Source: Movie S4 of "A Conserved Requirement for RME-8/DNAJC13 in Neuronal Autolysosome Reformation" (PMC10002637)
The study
The authors ask what RME-8/DNAJC13, a co-chaperone known from endosomes and linked to neurological disease, does for lysosomes and autophagy in neurons. They use C. elegans touch neurons in the living animal and primary cortical neurons from mouse embryos (E18-19) in culture, in which the protein is knocked down with shRNA.

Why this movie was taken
It is the control for a matching movie of a knockdown neuron. A cultured mouse cortical neuron was co-transfected at DIV5 (day 5 in vitro) with control shRNA and GFP-LAMP1, and filmed live at DIV16 by confocal microscopy at 37°C. Green is GFP-LAMP1, a marker of lysosomal organelles. Single panel showing proximal processes; the caption places the soma toward the left. Images were taken every 2 s over a stated 200 s; the file has 180 frames, more than this implies, so the time per file frame is uncertain. No clock or scale bar is visible in the frames supplied.

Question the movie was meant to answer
What do LAMP1-labelled organelles look like in the processes of a control neuron, and how, if at all, do they move?

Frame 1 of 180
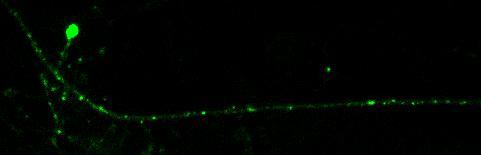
This neuron distributes its lysosomal system along its processes as many small, separate organelles. GFP-LAMP1, a membrane glycoprotein, marks them as compact puncta strung along the long main process and the shorter processes crossing nearer the soma side. LAMP1 labels late endosomes, lysosomes and some transport carriers, so not every punctum need be a mature, degradative lysosome.

In neurons generally, kinesins carry such organelles outward along microtubules and dynein brings them back, delivering endocytic and autophagic cargo toward the protease-rich soma. Autophagosomes fuse with lysosomes, which are later regenerated by membrane tubulation and scission. RME-8/DNAJC13 works with Hsc70 on endosomes; the study asks whether it also serves this lysosomal cycle. Control shRNA should leave RME-8 in place, so this cell sets the baseline for organelle shape and transport.

At the start, most puncta are round or slightly elongated, with a few brighter patches that may be larger organelles or unresolved clusters; no long LAMP1 tubules are evident. Fainter signal between them probably comes from small carriers or GFP-LAMP1 on the plasma membrane. The intensely labelled bulb on a short stalk could be a neurite swelling or a strongly expressing cell fragment; its identity is unclear. One frame cannot show which organelles are moving.

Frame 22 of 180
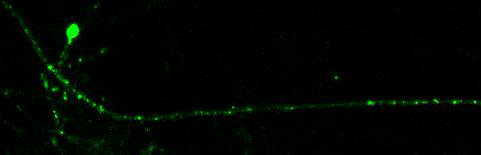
The neuron moves part of its lysosomal pool in both directions while other organelles stay docked. One LAMP1 punctum steps somaward past the docked punctum just before the bend by frame 7, then slows as it enters the crossing. A second leaves the crossing and continues toward the soma end through frame 19. Their short, repeated steps suggest dynein-driven return. Beyond the bend, many dimmer puncta are displaced outward, covering about four times as much of the process per frame, which fits small kinesin-driven carriers. These are too alike to identify singly, but the pattern as a whole shifts outward.

The bright patch in the distal part, the punctum before the bend and several in the short crossing processes hold their places throughout. They rule out whole-cell or stage drift as the cause of the movement. They may be tethered, held by opposing motors, or engaged in local degradation or fusion.

The brighter stretches near the crossing at frames 15–22 are at least partly inward organelles that have slowed and bunched there, so they do not establish fusion or tubulation. One isolated punctum outside the process retraces a single short line, then turns off it at a right angle by frame 22, which favours travel in a dim neurite over loose debris.

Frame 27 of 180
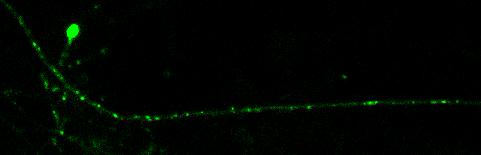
The neuron sends fast carriers outward past parked lysosomal organelles in the same process. Between the crossing and the bend, one bright LAMP1 punctum stays nearly in place. From frame 24 two others, one starting on each side of it, advance in long, fairly even steps over frames 25–27 to the bend and beyond, away from the soma side. Their constant spacing and pace make the matches fairly secure, and such long runs are probably kinesin-driven. Two runs still do not establish a net direction for the pool.

The elongated LAMP1 stretch at the crossing keeps much the same position from frame 24 on, so a paused cluster or held organelle now seems likelier there than a travelling tubule. The bright distal patch also remains docked. Farther out, another bright organelle creeps somaward in the first steps of the interval and then almost stops, while faster, dimmer carriers pass it. Outward and inward cargo therefore share this process at very different speeds.

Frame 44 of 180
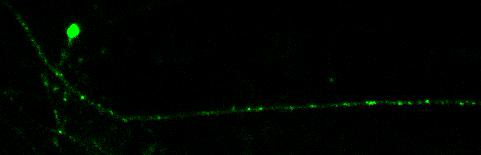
The neuron sends a loose convoy of fast LAMP1 carriers outward while a bright organelle returns slowly in the distal process. At frame 27 puncta crowd the bend and the process just beyond it. Individual carriers can then be followed in long, even steps away from the soma side, one to about frame 36 and another from frame 33 to 38, probably kinesin-driven. Few follow behind, so the LAMP1 signal beyond the bend falls to about half by frame 44.

The distal part fills partly from the other direction. A bright organelle that was almost still at frame 28 creeps somaward, then lengthens its steps and is close to the distal patch by frame 44. This is probably dynein-driven, and its pace remains several-fold slower than the outward carriers. The shift of the pool was therefore not purely outward.

The docked punctum before the bend and the bright distal patch hold their places and stay bright, so bleaching or focus loss alone is a poor explanation for the thinning. The LAMP1 stretch at the crossing changes length and resolves into compact puncta by frames 41–44, so it was more likely a changing cluster than one held organelle, as I had allowed earlier.

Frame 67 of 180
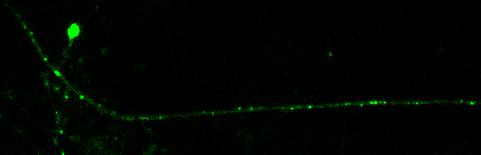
The neuron runs lysosomal traffic in both directions along this process. The bright organelle that had been approaching the distal patch from farther out reaches it by frame 48. An outward carrier then arrives just on the soma side of the patch at frames 53–54. From the same place one organelle starts a long somaward run that can be followed in nearly every frame to frame 67, with a pause around frames 64–66. It is probably dynein-driven; whether the outward carrier reversed or two organelles crossed there is unresolved. Meanwhile brighter puncta enter at the soma end around frame 59 and others appear farther along to the crossing by frame 67, consistent with kinesin-driven supply.

The core of the distal patch keeps the same position and brightness throughout. It is therefore best read as one long-docked organelle, or a tight group, whose outline changes as passing organelles overlap it. Merging of their signals does not demonstrate fusion.

Puncta reappear beyond the bend by frame 52, so the earlier outward shift was transient rather than a lasting displacement. The isolated punctum now moves steadily away from the process along one line, again favouring a dim neurite over loose debris.

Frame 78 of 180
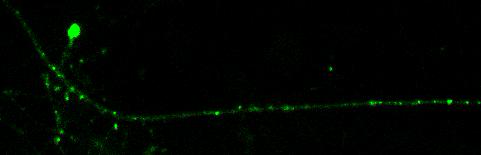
The neuron sends LAMP1 organelles past a docked one and probably diverts one into a side branch. The bright stretch at the crossing at frame 67 moves outward in long steps to the docked punctum at frame 69, to just before the bend at frame 71 and to the bend itself at frame 72, with another organelle close behind, consistent with kinesin. The docked punctum brightens as they pass and then remains, which looks like transient overlap rather than fusion. By frame 73 a new punctum sits just off the shaft at the bend, and it hovers there through frame 78. It probably turned into a dim branch and stalled, though arrival along a crossing neurite is also possible.

The isolated punctum slows, pauses around frames 73–74, then reverses faster along the same line. This strengthens the case for motor-driven transport in a dim neurite. In the crossing process, another organelle creeps toward the crossing, much slower than traffic in the long process. Distally, organelles drift somaward into the docked patch around frames 68–72 and briefly widen it, and the patch persists.

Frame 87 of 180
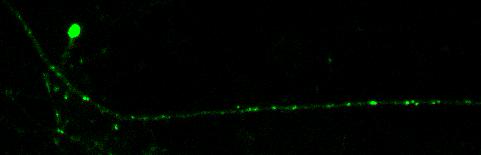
The neuron moves a group of LAMP1 organelles back toward the soma, the best evidence yet for grouped inward traffic here. A bright, compact signal beyond the distal patch at frame 78 stretches out by frame 79 and resolves into several puncta by frame 81. They then shift steadily somaward through frame 87, while the distal patch stays put. Similar steps across successive frames suggest sustained dynein-driven transport. The resolution into puncta is best read as overlapping organelles spreading out, since fission would look the same.

Other carriers stop and start. Midway along the process, one runs outward to just short of a slow, bright organelle by about frame 79 and from frame 81 stays parked there. Before the bend, another organelle closes on the docked punctum over frames 84–85, and their signals merge by frame 87; contact or overlap is possible. The isolated punctum reverses again after frame 79, then stalls and dims, probably leaving focus. The organelle just off the bend remains parked.

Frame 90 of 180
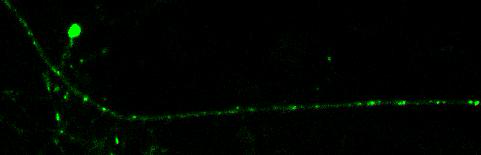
The neuron releases two organelles that had been held up, while inward traffic in the distal process continues. Before the bend, the signal that merged with the docked punctum by frame 87 separates again: one organelle emerges on the far side and advances in fairly even steps toward the bend through frame 90, leaving the docked one behind. The encounter was therefore probably passing contact rather than complete fusion, followed by kinesin-driven outward travel.

The organelle parked just off the bend also leaves, moving directly away from the shaft and lengthening along its path. This supports a dim neurite there, though a branch and a crossing process remain indistinguishable. The lengthening may be motion blur or membrane stretching.

Distally, the group seen earlier keeps moving somaward but has not yet reached the docked patch by frame 90. A bright signal enters from farther out at frame 89 and appears as two puncta at frame 90, shifted slightly inward, so dynein-driven return probably has a continuing supply.

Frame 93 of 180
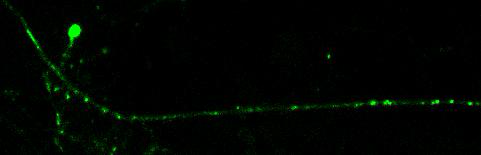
The neuron brings successive LAMP1 organelles somaward at different speeds, while an elongated carrier heads outward from the soma end. Distally, a pair just beyond the stopping site shifts inward in modest, fairly even steps through frame 93. The two organelles that had just entered farther out move faster, their gap widening as the leader runs ahead and closes on a slower punctum. The small spacings make these matches more secure. They probably travel on separate dynein teams rather than as one linked cargo; the leader's close approach does not show fusion.

Near the soma, a bright LAMP1 streak enters by frame 91, advances toward the crossing and lengthens through frame 93. This outward run is probably kinesin-driven and is the best candidate yet for a tubular carrier, though a spreading file of organelles or motion blur remains possible.

The organelle released before the bend advances until frame 92, then pauses short of a punctum parked there. The one off the bend continues away, slowing and dimming.

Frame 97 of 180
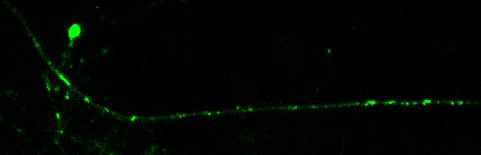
The neuron drives an elongated LAMP1 carrier outward past the crossing, and this is now the strongest evidence for a tubular lysosomal organelle. Through frame 97 the streak advances in large, fairly even steps toward the bend. It shortens, then partly lengthens again, but stays coherent at nearly three times the apparent length of a single punctum, which favours one membrane compartment, probably kinesin-pulled, over a file of independent organelles. Its length is close to one step, so motion smear may exaggerate it. Regeneration tubules are elongated in other cells, but no parent organelle is visible here. Newly made LAMP proteins also travel into axons in fast outward carriers distinct from lysosomes, and form tubules in neurons [PMC11868546].

Distally, the fast leader catches the slower organelle by frame 94, and the combined signal then creeps somaward at about half the leader's speed. Shared movement suggests tethering, fusion or traffic held up on one track. The front of the earlier inward group meanwhile reaches the docked patch at frame 96.

The organelle paused near the bend resumes in shortening steps and merges with the parked punctum there by frame 97. Overlap or docking would look the same.

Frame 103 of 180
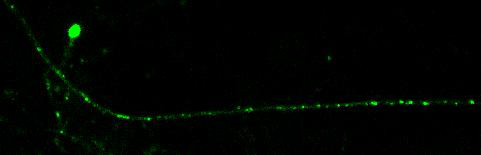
The neuron carries the elongated LAMP1 organelle past the docked punctum and almost to the bend, with a brief pause. Its steps stay large through frame 101, nearly stop between frames 101 and 102, then resume. It remains elongated while almost still, so motion smear now explains its shape poorly. A tubular or stretched organelle, probably kinesin-driven, is more likely, though tightly linked organelles remain possible. It overlaps the docked punctum around frame 99, but both persist afterward, arguing against complete fusion. Its thinning and dimming by frame 103 could reflect changing shape or focus.

At the bend, the merged signal breaks up and a punctum advances beyond it, leaving little behind, so that site held its organelles only temporarily.

Distally, inward organelles pass through the stopping site: puncta emerge on its soma side over frames 97–101 and continue in modest steps, probably dynein-driven, while the docked signal stays in place and others close in from farther out. The isolated organelle reverses toward the process around frame 100, then nearly stalls.

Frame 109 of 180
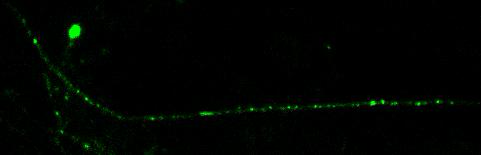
The neuron takes the elongated LAMP1 organelle around the bend and well beyond it without gathering up what it passes. After a shorter step to frame 104, it advances in large, fairly even steps, probably kinesin-driven. It overlaps the punctum just past the bend at frame 105, forming an arch, then leaves it behind by frame 107. They probably use neighbouring microtubules or squeeze past one another. Its recovered brightness suggests that the earlier dimming was focus or orientation rather than membrane loss.

From the soma end, a compact organelle probably follows outward at about half that speed, so cargoes on the same process do not share one pace.

Distally, dynein-driven return probably continues: several puncta shift somaward, one merging with the stopping site around frame 107, while another between them barely moves. Fusion remains undemonstrated. A bright organelle enters along a dim side neurite and heads for the docked punctum at the lower end of the short process; the isolated one moves away from the long process again, then stalls.

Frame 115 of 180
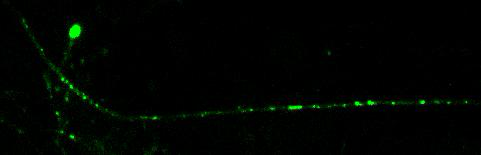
The neuron keeps the elongated LAMP1 carrier on its outward run, and smear is now an even weaker explanation for its shape. Its steps shorten from frame 111 to 115 while its length hardly changes, whereas motion blur should shrink with speed. A tubular or stretched organelle, probably kinesin-driven, fits best. It overlaps a stationary punctum around frame 112 and leaves it in place, another pass without visible uptake.

The compact organelle following outward moves more slowly and unevenly, reaching the crossing by frame 115, where it becomes hard to separate from neighbouring puncta.

Distally, the docked signal at the stopping site keeps its place while inward organelles file through it: one emerges on its soma side and moves on over frames 111–115, another closes in from outside and overlaps it, and puncta farther out approach at differing rates. Dynein probably drives these passing organelles rather than the docked one. Outward and inward cargo are now converging. At the lower end of the short process, the incoming organelle stalls from frame 113, just short of the docked punctum there.

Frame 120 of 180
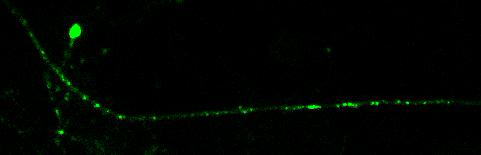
The neuron's outward carrier stalls among inward organelles, then gets past. The bright core of the elongated LAMP1 organelle barely advances from frame 115 to 119, at a place where a dimmer punctum has long been docked, while smaller puncta gather on its far side into a beaded chain. At frame 120 the same elongated signal, with nearly the same length, lies farther out with only faint puncta behind it, so the carrier has probably resumed kinesin-driven travel; brief fusion or exchange within the chain would not be visible. Crowding, contact with the docked organelle, or opposing motors on a linked cargo might explain the pause. Inward puncta elsewhere keep moving, so uneven frame timing does not.

Distally, the docked signal stays put as further organelles pass it in modest somaward steps. One of these stops a short way to its soma side from frame 118, forming a second bright parked patch.

Nearer the soma, a compact organelle advances steadily to the bend, and another approaches the crossing. In the lower short process, the stalled organelle resumes by frame 117 and becomes indistinguishable from its neighbour by frame 119; contact is possible, fusion unproven.

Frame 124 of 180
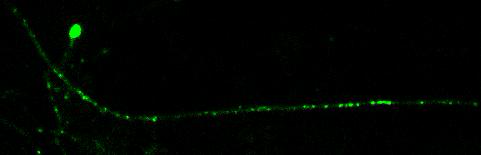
The neuron resolves the head-on encounter: the elongated LAMP1 carrier travels outward through the inward stream and beyond both organelles of the distal stopping site. It advances in large, slightly uneven steps while keeping nearly the same length, so its identity after frame 120 is much more secure. Kinesin probably regained control after the stall. Its signal overlaps successive puncta from frame 121 to 123, yet separate puncta remain on its soma side by frame 124, some apparently still drifting inward. This favours passage, perhaps on neighbouring microtubules, over complete fusion, although brief content exchange would be invisible with a membrane marker.

Near the soma, the compact organelle rounds the bend, slows, and overlaps the stationary punctum just beyond by frame 124. In the lower short process, the merged signal splits at frame 121, and one organelle moves off sideways in steady steps. The earlier merger was therefore probably temporary contact, with departure along a crossing neurite, though fission cannot be excluded.

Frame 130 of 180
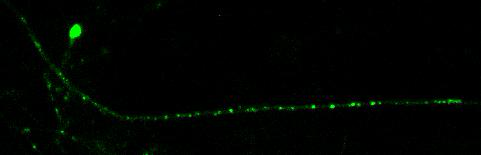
The neuron keeps exporting its elongated LAMP1 carrier, which slows in traffic but does not absorb what it meets. The carrier takes large outward steps to frame 126, progressively shorter ones to 129, then a large one to 130, with nearly constant length. At frames 128–129 it bows to one side of the neurite over puncta, leaving one almost where it was. This favours side-by-side passage, probably on separate microtubules, and the slowing may reflect obstruction.

The compact organelle near the bend departs outward with a similar slow-then-fast rhythm. Uneven frame timing could therefore contribute, although the carrier slows more. Several puncta then lie beyond the bend, so the one left there is no longer identifiable.

At the distal stopping site, a bright organelle stays put after the carrier leaves; a smaller one drifts somaward and overlaps it by frame 128, with docking or fusion undetermined. The patch just to its soma side also stays parked, but two organelles beyond that keep stepping somaward, so inward traffic continues there while the outermost part is quieter. The organelle leaving the lower process stalls after frame 127, and a second one approaches it from below.

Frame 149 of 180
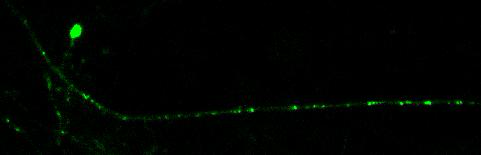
The neuron continues inward lysosomal traffic and sends one long-parked organelle back outward. The elongated LAMP1 carrier is gone from the visible process by frame 133, probably having run past its outer limit. Two compact organelles lying somaward of the distal docked ones move toward the soma in similar steps through frame 139, their spacing shrinking, which suggests separate cargoes on similar dynein teams. One can be followed to a slow stretch farther in at frames 143–149.

The bright organelle parked just somaward of the distal docked one starts outward after frame 139. From frame 142 it takes long steps past the docked organelle, crosses a bright inward one at frame 147 and slows in the outer process by frame 149. Kinesin probably took over from whatever held it, so docking here is lasting but reversible. Meanwhile organelles from the outermost part step somaward at a steady pace, replenishing the inward supply. Parked organelles persist before the bend and midway, where one sits slightly off the axis.

Beside the lower process, two puncta paired since about frame 133 look merged at frames 143–146, then one moves away by frame 149; contact explains this as well as fission. The isolated organelle, now faint, appears to follow an arching path away from its old line, as expected in a dim neurite.

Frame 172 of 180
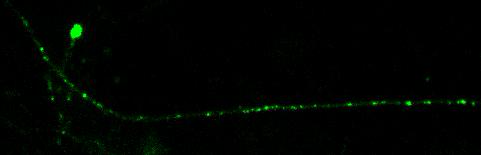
The neuron keeps returning lysosomal organelles toward the soma, and one now passes a parked organelle from behind. Distally, the large, bright LAMP1 organelle that had travelled outward settles by about frame 154 and holds its place, while another lies just farther out at frame 161, has crossed to its soma side by frame 164, and continues inward through frame 172. The two sit on slightly different sides of the neurite and remain separate, so passage on neighbouring microtubules, probably dynein-driven, fits better than fusion. The parked signal then breaks up at frame 168: a dimmer remnant stays until about frame 170, while another punctum appears to step outward. Overlapping organelles separating or true fission could explain this.

Midway, inward organelles follow one another in steady steps, so the crowded row at frame 164 lies somaward by frame 172. The punctum before the bend stays docked throughout. From frame 167 LAMP1 organelles enter at the soma end and advance toward the crossing, so outward supply continues, probably by kinesin.

A faint isolated organelle, probably the earlier one at the far end of its arching path, approaches the process, then stops from about frame 169.

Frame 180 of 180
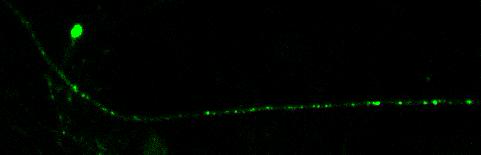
The neuron ends the movie with strong inward lysosomal traffic that runs alongside outward delivery. Distally, several LAMP1 organelles step somaward in most frames from 172 to 180, leaving a dim stationary punctum behind. A newcomer from farther out moves faster, closes on the one ahead by frame 177 and shares one bright signal with it from frame 179. Another slows at a parked organelle by frame 179 and stays, forming an elongated patch. Docking, overlap or fusion could explain either meeting.

Midway, a pair separates as it moves inward; its leader slows through frame 180. Near the soma, a bright punctum pauses at frames 176–177, then advances toward the docked one before the bend. Dynein and kinesin probably drive these opposing runs.

Across the movie, this control process carries mostly compact, separable organelles moving both ways, with reversible docking and one clear elongated carrier. Its effect on degradation, and any role of RME-8, cannot be judged from this cell alone.

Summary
The neuron spreads its lysosomal system along its processes as compact GFP-LAMP1 organelles, some parked and others travelling in both directions. Opposing motors probably drive this: kinesin outward and dynein somaward, if the long process is an axon with uniform microtubules. The movie does not establish that, but outward carriers are often several-fold faster than inward organelles, and in mouse cortical axons LAMP1 organelles also move faster outward [PMC9718525].

Both directions are active from the first frames. Fast outward carriers shifted the pool transiently over frames 24–44, and the process beyond the bend refilled by frame 52. Inward runs are clear at frames 28–48 and 54–67, and as groups over frames 79–96. An elongated carrier entered from the soma end by frame 91, rounded the bend after frame 103, and stalled among other organelles over frames 115–119. It then passed the distal stopping site by frame 124 and was gone by frame 133. Inward traffic predominated distally to frame 180, but one long-parked organelle ran outward over frames 140–149, and organelles near the soma still moved outward.

Organelles often overlapped, then separated; complete fusion was never demonstrated. Some docking lasted the whole movie, while other parking was reversible. Frame numbers are safer than seconds because the interval is uncertain.

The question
The movie answers this partly. In this control neuron, LAMP1-labelled organelles are mostly small, round or slightly elongated, and separable (frames 1, 78 and 180). They move bidirectionally, with pauses, reversals and unequal speeds. Inward runs are best supported at frames 28–48, 54–67, 79–96 and 159–180; outward runs at frames 24–38, 67–72, 87–130 and 140–149. One persistent elongated carrier (frames 97 and 124), nearly three times the apparent length of a punctum, shows that such forms occur here, but they are uncommon. The punctum before the bend and the core of the distal patch are the clearest long-term docked organelles.

Similar puncta prevent reliable counts of moving fractions, net flux or fusion. LAMP1 alone does not report acidity or degradation, and one control cell cannot reveal RME-8's role.

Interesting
1. The distal patch keeps a fixed core from frame 1 to 180 while other organelles pass through it or pause beside it (frames 48, 97, 115, 124 and 180). It is probably one docked organelle or a tight group, perhaps at a local tether, bouton or branch. I am fairly sure it persists, unsure why; slow exchange of its contents or members cannot be excluded. Photobleaching the patch, with microtubule-end, ER and synaptic markers, would test this.

2. The elongated carrier keeps its shape when nearly stalled (frames 101–102 and 115–119), favouring a tubular organelle over motion smear. Confidence is moderate; linked organelles remain possible. In rat or mouse neurons generally, newly made LAMP proteins can form tubular organelles and enter axons in fast outward carriers distinct from lysosomes [PMC11868546], so a biosynthetic carrier is as plausible as a regeneration tubule or mature lysosome. Faster super-resolution imaging with RAB6, acidity and cathepsin probes could distinguish them.

3. Outward and inward cargoes meet, sometimes slow, then pass while remaining separate (frames 115–130 and 147), and an inward organelle overtakes a parked one on the other side of the neurite (frames 161–164). Crowding, contact with a docked organelle or motor competition could cause the delay, with neighbouring microtubules allowing passage. Passage is fairly secure; the cause of slowing is not. Timestamped imaging with labelled microtubules would test obstruction, and a photoactivatable lumenal marker would reveal content exchange.

